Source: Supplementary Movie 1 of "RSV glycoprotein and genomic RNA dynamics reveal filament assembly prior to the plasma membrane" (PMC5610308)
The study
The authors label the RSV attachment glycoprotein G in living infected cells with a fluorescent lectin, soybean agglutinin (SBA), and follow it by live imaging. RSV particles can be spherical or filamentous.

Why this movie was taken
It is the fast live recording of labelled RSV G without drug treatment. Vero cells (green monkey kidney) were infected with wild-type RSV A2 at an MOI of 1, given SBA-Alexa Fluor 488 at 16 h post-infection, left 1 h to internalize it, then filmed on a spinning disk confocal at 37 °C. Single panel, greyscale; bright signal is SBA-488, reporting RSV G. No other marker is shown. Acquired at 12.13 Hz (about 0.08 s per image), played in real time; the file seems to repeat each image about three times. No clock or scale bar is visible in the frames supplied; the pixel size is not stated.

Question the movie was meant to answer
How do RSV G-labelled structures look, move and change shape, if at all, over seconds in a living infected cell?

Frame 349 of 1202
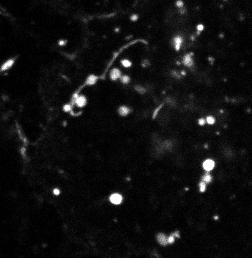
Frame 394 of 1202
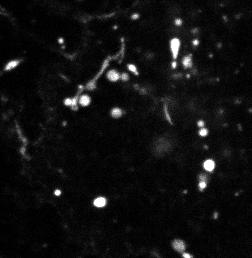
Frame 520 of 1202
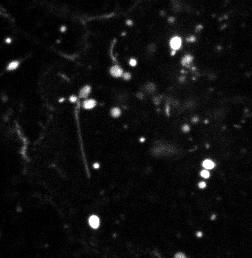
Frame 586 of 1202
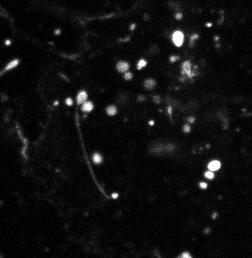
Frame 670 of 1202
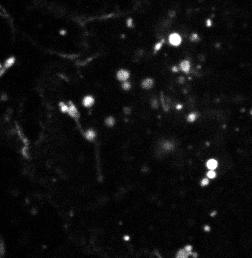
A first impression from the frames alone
Possible tubule scission: a thread appears on a neighbouring endosome as the leading process collapses, then drifts free. At frame 446 the leading process reaches close to the dim endosome. By 481 it has shortened and a small knob sits on that endosome. At 515 the knob is a forked process, at 520 a long arc, at 549 a curved thread clear of the body, and by 583 faint fragments. The distal part of the process may have been cut off and briefly handed to another endosome, or that endosome may have made and released its own thread. Either would produce a free G-positive filament inside the cell within about 3 s, which matters for where filamentous RSV assembles. Origin and fate are inferred.

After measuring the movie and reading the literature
A viral-protein thread snaps off its endosome
In one event in one living cell infected with respiratory syncytial virus, a small compartment carrying the viral G protein appears to grow a thin thread about 3-4 micrometres long, which comes away at its base within seconds and then shrinks to a few dots.

What is missing comes first. No volume, membrane marker or fission inhibitor is available, so scission is inferred, and this is one event in one cell. Of five body-attached threads followed by eye in the movie, only this one detaches cleanly, and none of four other movies gives a firm repeat.

The first reader saw a real event and offered two origins. The images favour the second: the neighbouring endosome makes its own thread. The leading process had been touching this endosome, but it withdraws as one piece. When a knob appears on the endosome at frame 478, the nearest process pixel is 15.6 pixels from the endosome centre and the space between is at background. The endosome gained no signal during contact. Handing over a cut piece is unlikely.

The knob lengthens into a thread of about 3-4 micrometres, and its tip meets two small puncta. Through frame 535 it is joined to the endosome. One image later the link falls to near background and remains close to it to 601. Across that step the endosome's width and peak barely change (5.68 to 5.44 pixels; 142 to 136), so a sudden loss of focus does not explain it. The thread then shrinks into two or three dots. A break at the base of a membrane tubule is the best reading, at about 65%.

Measurements against it: the endosome had dimmed by a third before the break, so it was moving in depth; a slight excess in the link band returns in some late images; and elsewhere in this cell a free rod meets a sphere and another thread lengthens with no visible parent. A visiting filament therefore stays possible, at about 20%. Absolute time is uncertain, since Fig. 6a labels disagree with 12.13 Hz. In Movie 5 a faint thread also loses its join, but may only have crossed. The nocodazole movie has no long threads in the frames sampled and cannot test detachment.

The paper reports extension, retraction and branching. Its Fig. 6 panels stop before this event, Figs 7, 9, S1 and S2 do not mark detachment, and its model keeps the filament on its vesicle. Outside virology, tubules breaking from endosomes are well described, including in lectin-labelled cells filmed the same way (PMC7156633; PMC5412567). What is new is one apparent example on an RSV G-labelled endosome. Its cause is untested, and it does not show release of a viral filament: the thread did not persist and no RNA or matrix protein was imaged with it.

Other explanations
1. A pre-existing free filament comes into focus, sticks to the endosome and leaves (about 20%). For: a free rod meets a sphere at about 145-154 and a rod reappears at 166-178, and another thread lengthens at 172-259 with no visible parent body. Against: this one starts as a knob on the endosome, and later breaks into puncta.
2. The neck tilts out of focus, no scission (about 12%). For: endosome peak falls 208 -> 142 before the break, and a nearby vesicle dims about 25%; slight late link excess. Against: no width or peak change at the break; one-image loss; the base moves away; the gap remains as the endosome partly rebrightens.
3. Distal part of the leading process cut and handed over (about 3%). For: contact at 448-457, and the process loses signal while the thread gains it, though saturation may explain that. Against: withdrawn whole, background gap, no endosome gain.
4. Splice, bleaching or display artefact (<1%).

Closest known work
PMC7156633 (opened), nearest: dendritic-cell early endosomes labelled with lectin WGA-488 and filmed by spinning disk; tubules detach, needing kinesin-1 and microtubules. Same: live lectin-labelled endosome and tubule detachment. Differs: no virus.
PMC5412567 (opened): live SNX1 tubules scored as base fission, fission elsewhere, or collapse; same kind of fate, no virus.
PMC5610308 (source, opened): same cells and label; extension, retraction and branching, not detachment.
PMC9262236 (opened): RSV RNPs move with Rab11 vesicles; says the site of final assembly is debated; no tubule scission in the passages read.
PMC7239482, PMC8353527 (abstracts only): recycling-tubule fission factors.
What is left as new: one apparent base detachment of an RSV G-labelled tubule.

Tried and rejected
Hand-over from the leading process. Mass balance: unusable because of saturation, defocus and puncta at the tip. Endosome dimming as proof of transfer: rejected, it partly rebrightens without the thread returning. Focus jump at the break: not found. Whole-field focus jump: one large vesicle stays at 29.8-33.0k. The link measure does detect a visible link (47-86 grey levels). Movie 5 as a firm repeat: not accepted. A check crashed part-way and was rerun as a check.

